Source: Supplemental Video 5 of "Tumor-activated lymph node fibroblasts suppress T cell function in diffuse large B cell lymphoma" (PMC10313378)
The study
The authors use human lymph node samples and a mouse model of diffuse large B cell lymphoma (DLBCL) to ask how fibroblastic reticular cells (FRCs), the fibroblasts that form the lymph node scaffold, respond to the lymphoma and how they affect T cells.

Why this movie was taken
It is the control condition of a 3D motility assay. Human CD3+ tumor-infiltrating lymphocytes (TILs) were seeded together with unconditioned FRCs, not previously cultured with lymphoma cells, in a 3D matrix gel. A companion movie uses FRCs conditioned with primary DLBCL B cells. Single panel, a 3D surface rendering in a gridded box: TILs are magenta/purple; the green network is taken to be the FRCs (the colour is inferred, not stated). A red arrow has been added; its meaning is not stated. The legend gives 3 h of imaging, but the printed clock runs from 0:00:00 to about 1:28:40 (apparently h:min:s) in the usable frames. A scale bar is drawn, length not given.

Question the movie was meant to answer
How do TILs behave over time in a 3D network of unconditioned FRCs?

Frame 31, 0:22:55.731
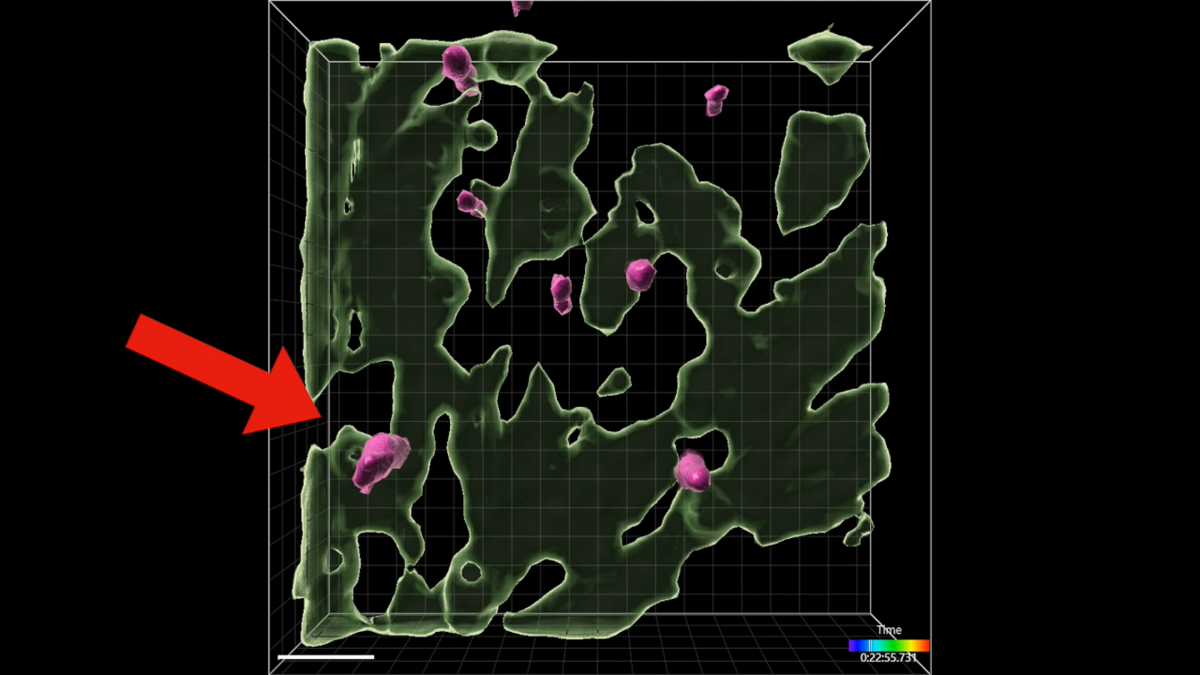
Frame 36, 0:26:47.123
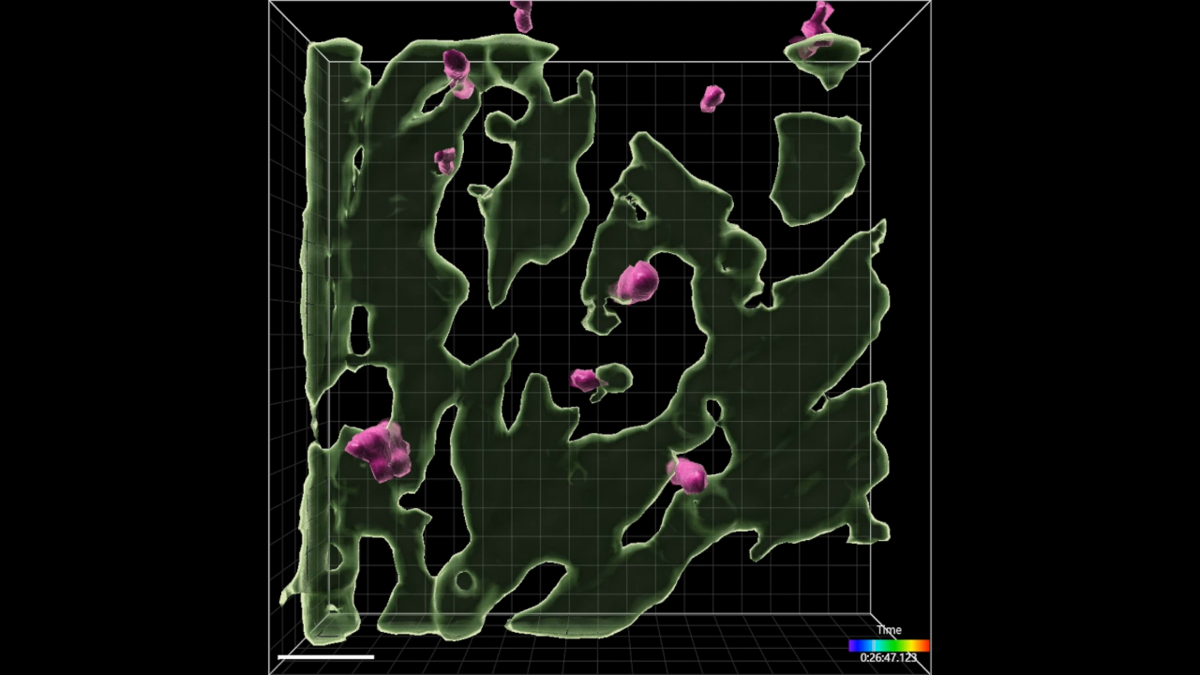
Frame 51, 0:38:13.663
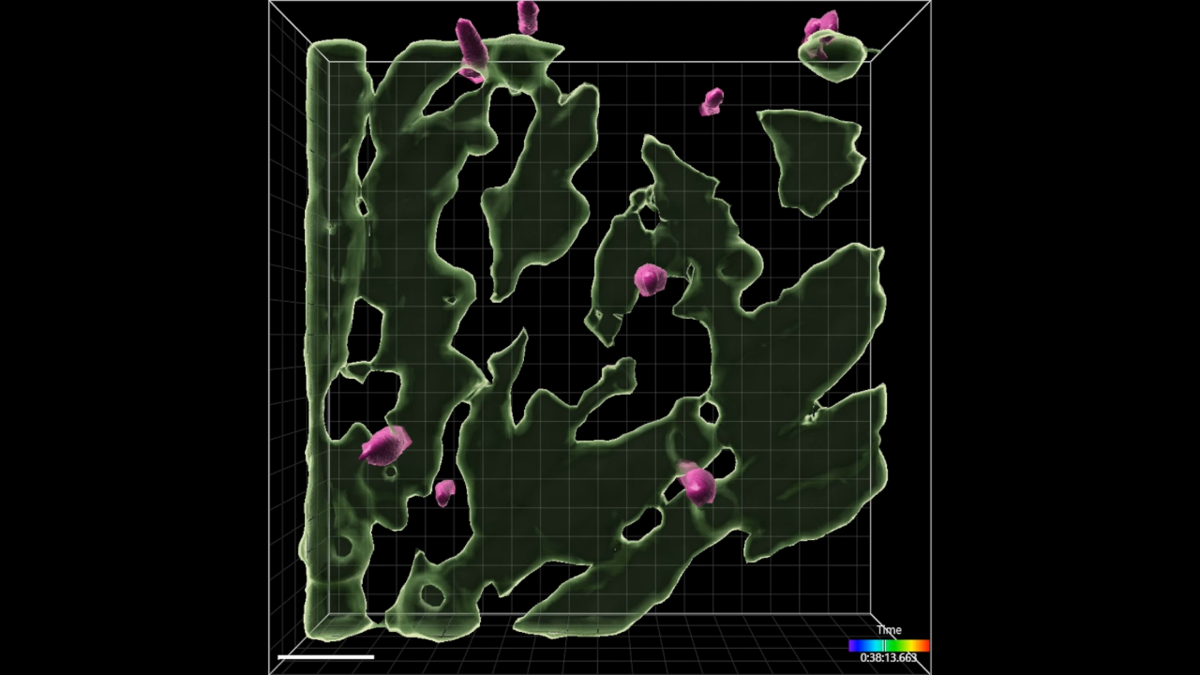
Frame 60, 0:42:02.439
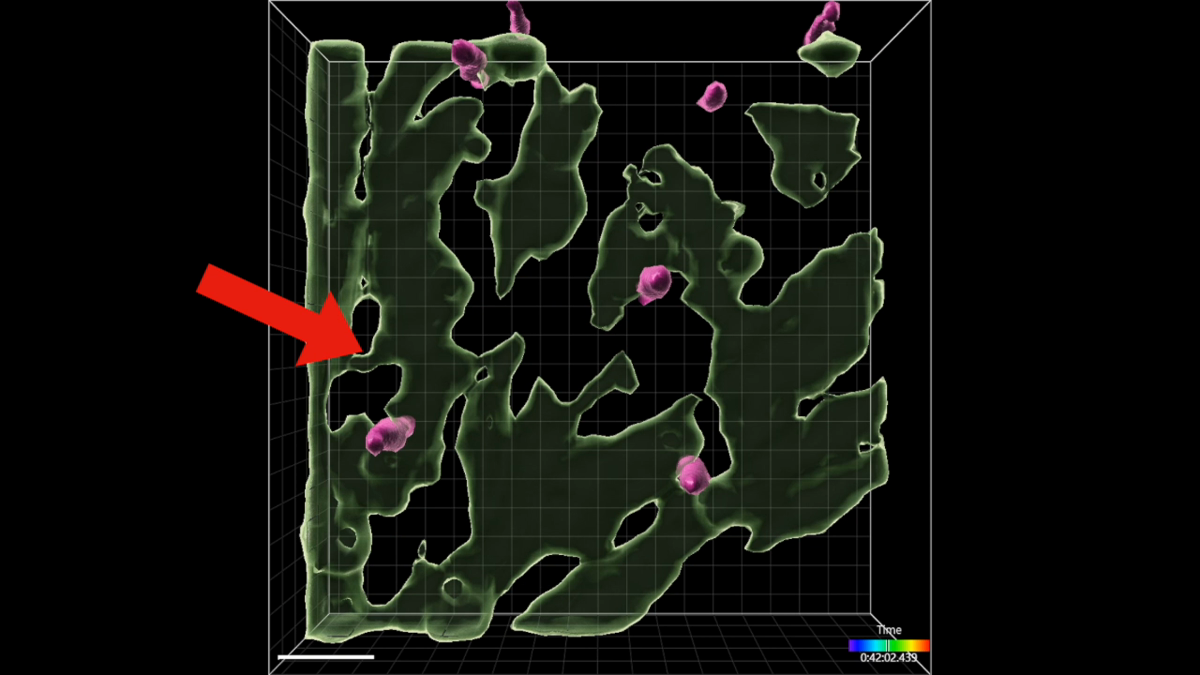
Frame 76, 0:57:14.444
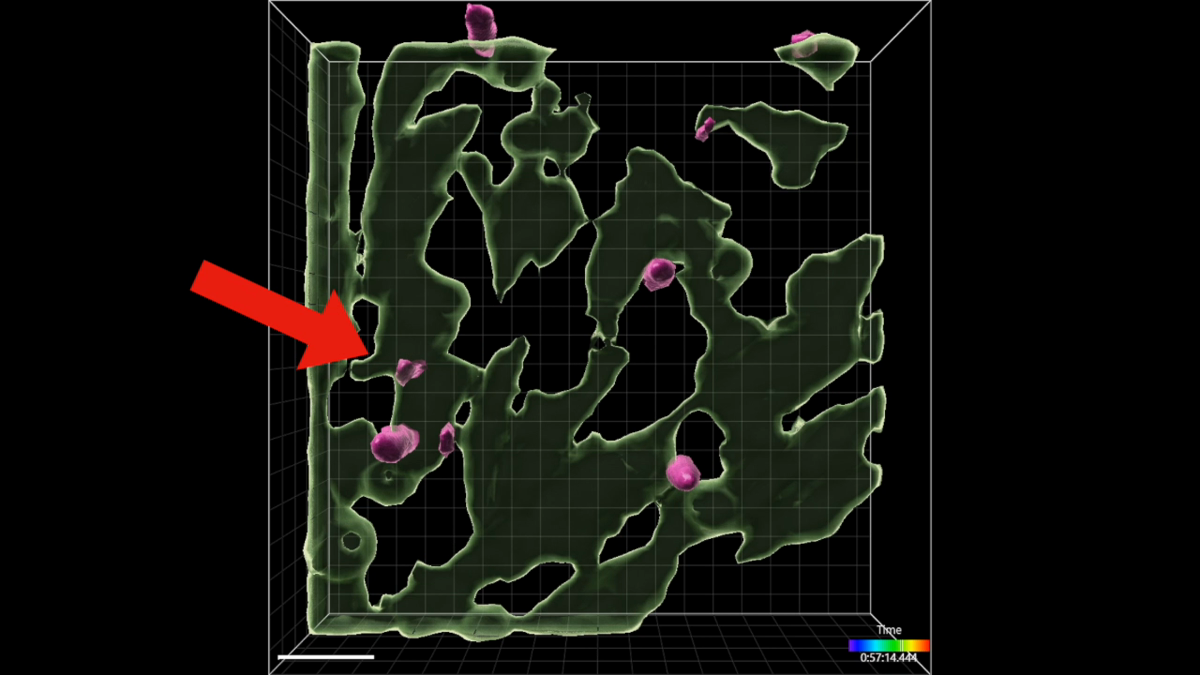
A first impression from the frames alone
One resident TIL body joins and releases small bodies again and again, with recurring spacing. Seen: the left-margin body touches or joins smaller bodies at about 0:15, 0:23-0:30, 0:46, 1:01, 1:17 and 1:28, and is separate from them between most of these times. The later joins are about 12-16 min apart. Summed area is similar before, during and after the 1:01 join, which favours touching cells over one cell changing shape. Inference: this cell may be a contact hub, such as an activated or antigen-presenting cell, or a chemokine source that small TILs revisit. Alternatively, the large body may shed and retake cytoplasmic pieces. With steps of about 4 min, the spacing may be chance or aliasing.

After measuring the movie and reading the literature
T-cell bodies touch often, without a rhythm
One slow T cell in a gel shares an outline with neighbouring T-cell bodies in 6 separate episodes, but the timing is no more regular than chance, and whether the neighbours are visiting cells or pieces of the same cell cannot be settled from this rendering.

What cannot be tested comes first: true contact in depth, and the identity of each small body through a join. The movie is a fixed-view rendering with 24 distinct images about four minutes apart, and small bodies often step 36-90 px and change in number between images.

The joining is there. One slow T cell at the left margin shares an outline with another body in 8 of 24 images, 6 episodes. The rhythm is not: intervals are 2, 6, 4, 4 and 3 images, and random timing is at least as regular 27% of the time, while a periodic control is detected at P=0.0013.

Are the partners visiting cells or pieces? The evidence is split. The total area of all bodies within 150 px jumps on joining in 2 of 6 episodes, from 1346 to 3195 px at 0:46 and from 1783 to 2817 px at 1:29, so something came from outside the visible set. It rises modestly in 1, stays flat in 1 and falls in 2. The flat one is the 1:01 join (2198, 2211, 2327 px), which agrees with the first reader. There the resident also ends at 0.71 of its earlier size; it ends smaller in 2 of 5 testable episodes and near its earlier size in 3. Its area does not trade off significantly with nearby small area. Arrivals therefore fit the set somewhat better, but a lobe or fragment fits 1:01, and bodies that appear suddenly may only have crossed the rendering threshold.

Is it a hub? Small bodies scattered at random nearby would touch it in 12-18% of images against 33% seen. Counted as 6 episodes this is P=0.24 or 0.05, depending on the radius. This is one cell. A second resident with no neighbour within 100 px joins in 0 of 24 images. In the companion 3D movie 1 of 3 residents swells and returns, and in the 2D movie T cells touch and part by eye, uncounted. T cells were settled onto the FRCs and CCL21 was added in bulk, so local crowding is expected; it was not shown to be the cause.

Figure 7 and Supplemental Figure 6 A-O plot motility, chemokines and adhesion, not T-T contacts. The nearest opened paper reports ICAM-1/LFA-1 T-cell clusters (PMC6143661), and brief serial T-cell contacts are known with other partners (PMC4412128). I judge this ordinary intermittent proximity among crowded T-cell bodies, at 0.65. Raw stacks at the stated 2 min interval would decide between visitors, fragments and overlap.

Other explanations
1. Shed-and-retake of pieces, or one cell extending and retracting lobes: about 0.16. For: t16 total conserved within 6% and A falls from 1376 to 979 px; smooth neck. Against: 2 of 6 episodes gain clearly more than was visible; no significant area trade-off.
2. Contact hub or chemokine source: about 0.10. For: 33% touching against 12-18% expected. Against: 6 episodes give P=0.24 or 0.05, 1 cell only, no marker, CCL21 added in bulk; directed approach cannot be tracked.
3. Depth overlap, or thresholding drop-out without real contact, for most events: about 0.08. For: front/behind shading at 1:17, bodies vanishing between images. Against: continuous-looking surfaces at 0:46 and 1:01. Raw stacks needed.
4. A real 12-16 min rhythm: about 0.01. P=0.27 on all 6 onsets; the step is a quarter to a third of the claimed period.

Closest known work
Nearest opened: PMC6143661 (passages): activated CD8 T cells form ICAM-1/LFA-1 homotypic clusters. Same: T-T adhesion in tumour-related T cells. Different: clusters of 4 or more, mouse tumours and in vitro; no serial pair contacts on FRCs.
PMC4412128 (opened, passages): expanded human T cells make mostly brief contacts, median 8 min, with monocytes. Same: serial minute-scale contacts. Different: target cells, no FRCs.
PMC3310707 (opened, passages): simulation in which an FRC network raises contacts between moving cells by about 20-25%. Different: model only.
PMC4466225 and PMC3962671 (T-T synapse papers): tried, not available.
PMC10313378 (source): does not report it in the parts examined.
Left as new: only that one slow TIL among FRCs shares outlines with neighbours in 6 episodes over 89 min; no mechanism.

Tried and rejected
My first area check added only the nearest body at 1:01 and wrongly rejected conservation; with all bodies within 150 px it holds for that event. Strict colour masks undercounted area, replaced. Swap null (17.5% overall, 2.7% for t>=9) is biased low because separated images exclude touching. Regularity rejected with a working positive control. The r2 track in video 6 jumped at t1 and is not used as a count. Whole-cell identity, depth and contact could not be tested.

